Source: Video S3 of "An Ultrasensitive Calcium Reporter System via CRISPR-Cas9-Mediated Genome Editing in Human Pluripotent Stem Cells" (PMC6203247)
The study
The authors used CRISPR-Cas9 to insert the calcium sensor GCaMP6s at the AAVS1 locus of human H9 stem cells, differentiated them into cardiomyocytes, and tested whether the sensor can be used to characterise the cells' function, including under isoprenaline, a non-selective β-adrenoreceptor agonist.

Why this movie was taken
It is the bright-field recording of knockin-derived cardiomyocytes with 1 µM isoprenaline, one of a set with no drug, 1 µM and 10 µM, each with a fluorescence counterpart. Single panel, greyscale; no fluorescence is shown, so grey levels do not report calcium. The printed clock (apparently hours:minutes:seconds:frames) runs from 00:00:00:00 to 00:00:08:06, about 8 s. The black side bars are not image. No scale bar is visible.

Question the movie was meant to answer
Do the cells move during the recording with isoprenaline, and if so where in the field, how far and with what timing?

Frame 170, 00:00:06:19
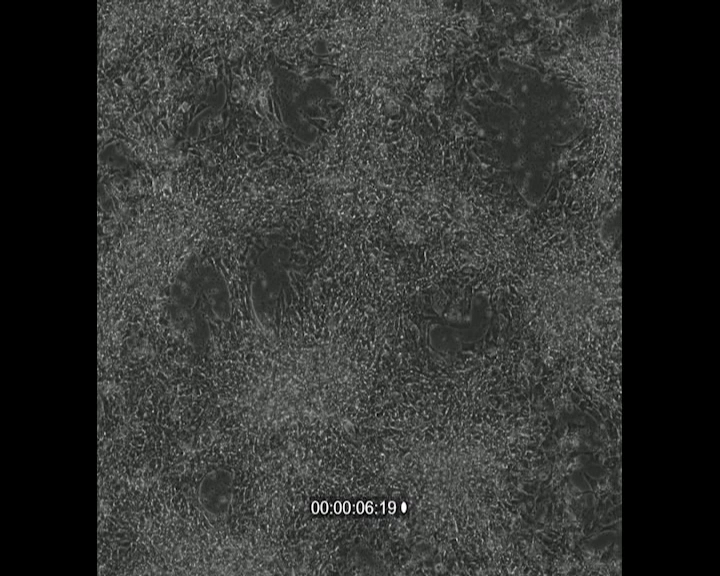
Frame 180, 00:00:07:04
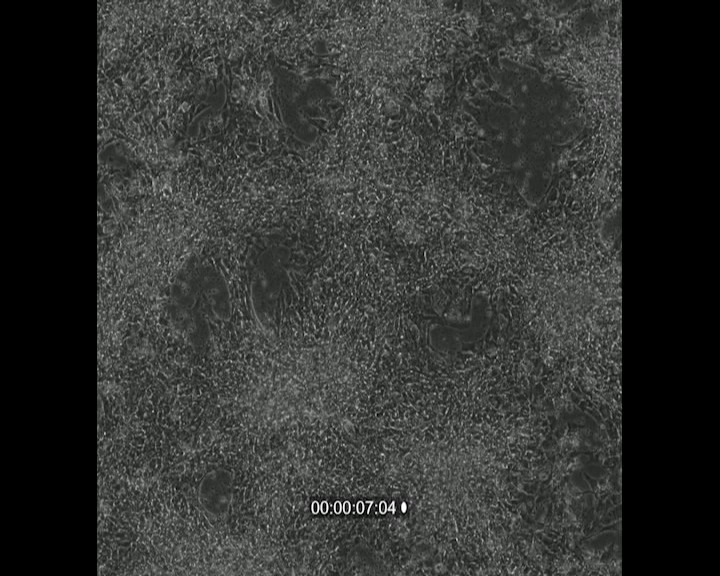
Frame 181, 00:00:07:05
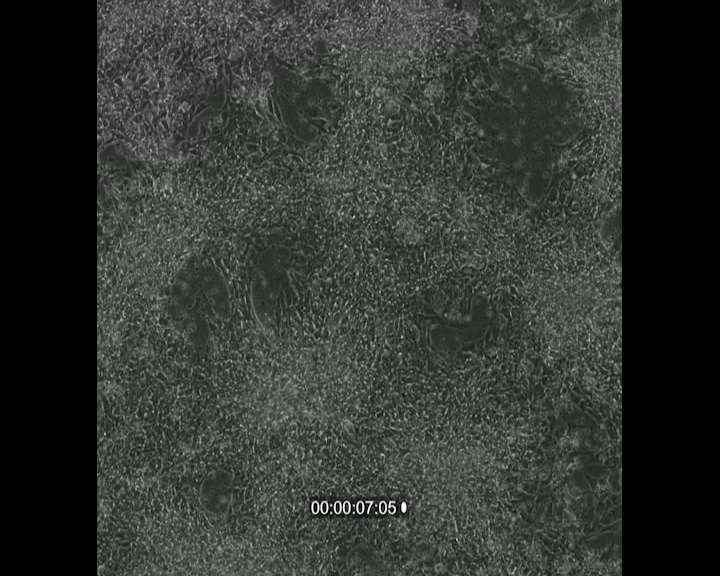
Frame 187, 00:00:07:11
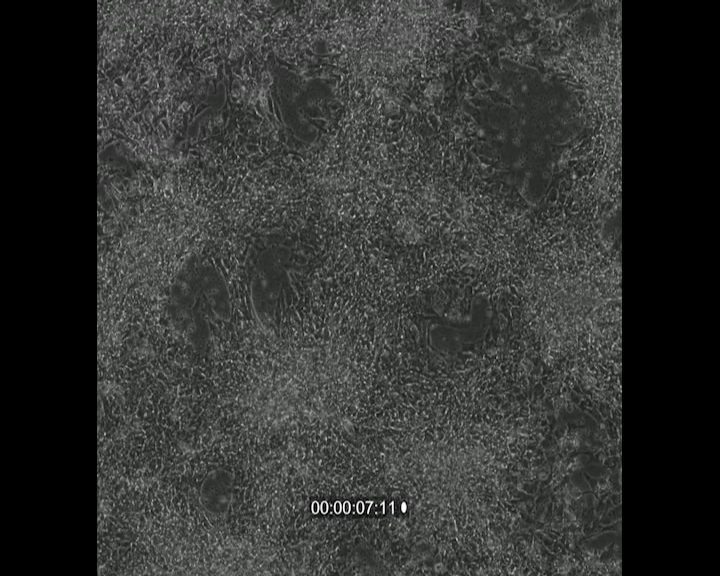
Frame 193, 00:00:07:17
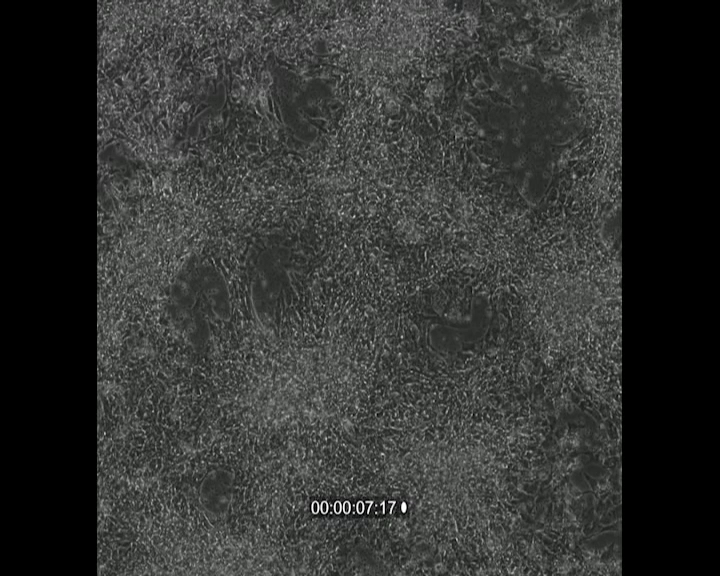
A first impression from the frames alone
One part-way shortening shows the tissue around the L-shaped opening leading the beat while a distant flank lags. The motion record in the notes catches beat 4 at about half of its full displacement. Cells around the L-shaped opening are near full shortening while the far flank is still at rest. The same early region lets go first in earlier beats, so the order looks like a fixed tissue property. Gap junctions usually carry excitation across a small well-coupled monolayer within a few hundredths of a second, so a lag lasting several displayed frames is long for conduction alone, although the field size is unknown. One guess is a pacemaker or early-activated site near a free edge, where fewer neighbours drain current. Another is that faster, stronger myocytes take up slack first. Only beat 4 shows the order of onset directly.

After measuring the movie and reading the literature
Lagging heart-cell patch is really moving backwards first
In the one half-completed beat of this film, cells around an L-shaped gap look ahead of a distant patch, but that patch has already moved the opposite way, and in separate calcium films of the same field the tissue below and outside the gap switches on after the patch in 15 of 15 beats.

This movie shows a sheet of beating human stem-cell-derived heart muscle with cell-free openings. The first reader saw one beat caught half-way, with tissue round an L-shaped opening ahead and a distant flank at rest, and proposed an early-activated site there.

What cannot be tested comes first. Calcium and motion were recorded separately, only one of four beats here is caught early, and divergence maps were too patchy to show which cells actively shorten.

The half-way image is real: about half of full motion at frames 181-183, 0.92 at 184. It is essentially one held image, so the lag spans one sample step. Tissue at the L has made about 55-70% of its final motion; the flank reads -0.02.

But the flank is not resting. It has moved 0.57 pixels, against 0.50 at full contraction, in the opposite direction (cosine -0.65); a rest frame gives 0.00. The tracker was checked on a synthetic contraction. Counting all eight isoprenaline beats, strong reversal appears in two, frames 181 and 109 of the 10 µM movie, which are the only two caught below half-way. The other six were first caught late and do not show it; one, with a doubtful reference frame, shows no flank lag at all. Without drug the flank reverses only weakly, and the tissue below the L is itself reversed and among the last to advance. The order is therefore not a fixed property of the tissue.

The fluorescence movies film the same openings. Calcium rises later than at the flank in 15 of 15 beats below the L and 15 of 15 outside it, whatever the placement of the regions within 15 pixels. Above the L it is later in 12 of 15, but not distinguishable from the flank at 0 and 1 µM. Fitted waves enter from upper left or lower left. An early site at the L is very unlikely, though not excluded for this movie.

The best reading, inferred, is mechanical: connected cells pull one another and some patches go backwards before being drawn forward. Stronger cells near the L remain possible. A compression artefact is unlikely because both regions were refreshed alike.

The source paper reports contracting and dilating regions and suggests stronger cells pull weaker ones, but gives no regional timing. Contraction order departing from electrical order is already reported (PMC7511828), as is multiphasic regional motion on rigid surfaces (PMC9299844). This is a new case of a known kind. The one residue is that calcium enters from a different side at 10 µM, in a single field, where drug and time cannot be separated.

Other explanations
Stronger or faster myocytes near the L taking up slack (about 15%): fits early motion with later calcium and early release below and outside the L; against, no lead below the L without drug in 4/4 frames and unsigned motion at 181 is not ahead of the flank. Not separable from the chosen reading without force or fast imaging.
Pacemaker or early site at the L edge (about 5%): against, 15/15 beats below and outside the L later than the flank and fitted calcium waves entering from upper left or lower left; for, no calcium during this movie, and above L is level with the flank at 0 and 1 µM.
Codec or blending artefact (about 4%): 1% of 16-px blocks unchanged from 180 to 181, both sides refreshed alike (flank 6.98, below L 7.34 grey levels); a blend would give one uniform positive fraction, not reversal.
Rolling shutter (about 2%): would give one fixed vertical order; the vertical calcium order is opposite at 10 µM and at 0/1 µM.
Slow conduction to the flank: not needed. Calcium spread across the field fits 26-69 ms per 500 px, about 1-2 cm/s on the inferred scale, so one 0.1 s step is not long for conduction here.
None of these or a mixture: about 9%.

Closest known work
Nearest: PMC7511828 (passages opened). Human iPSC cardiomyocyte sheets in which an electrical wave from one region is followed by contraction starting at multiple sites, so contraction order need not follow excitation, and the centre may be passively stretched. Same: motion order departs from activation order. Differs: field potentials with simultaneous motion. Left as new here: only that, in this field, an apparent laggard is a patch moving backwards first (2 beats).
PMC9299844 (passages opened): multiphasic regional motion and differing start times on rigid surfaces despite uniform action potentials; model has weaker cells stretched by stronger ones. Same proposed mechanism; differs in near-uniform activation.
PMC6895104 (passages opened): contraction origins and propagation mapped by image correlation; no calcium comparison in the passages read.
PMC4452796 (passages opened): rat monolayers with several initiation sites, number altered by isoproterenol; nearest to the change of calcium entry side.
PMC6203247: source, opened.

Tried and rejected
First optical flow and block matching under-read sub-pixel motion; replaced by template projection and a validated tracker. The first cross-movie comparison ignored offsets of up to about 10 px (measured); redone aligned. Divergence maps could not settle active against passive strain. 10 µM beat 1 goes against the reading (flank cos 0.97); its reference frame is doubtful (full flank motion 1.14 px against 0.50-0.84 in the other beats), so it was left out of a check but is counted in the 8. Reversal is not special to the flank: 9-10% of the field is reversed at frames 181 and 109, and 12-19% in the drug-free partial frames, where it is the tissue below the L that reverses (cos -0.25 to -0.38). Regions were hand-placed from the first reader's wording. Searches found no paper on this exact case, which is not proof of absence.

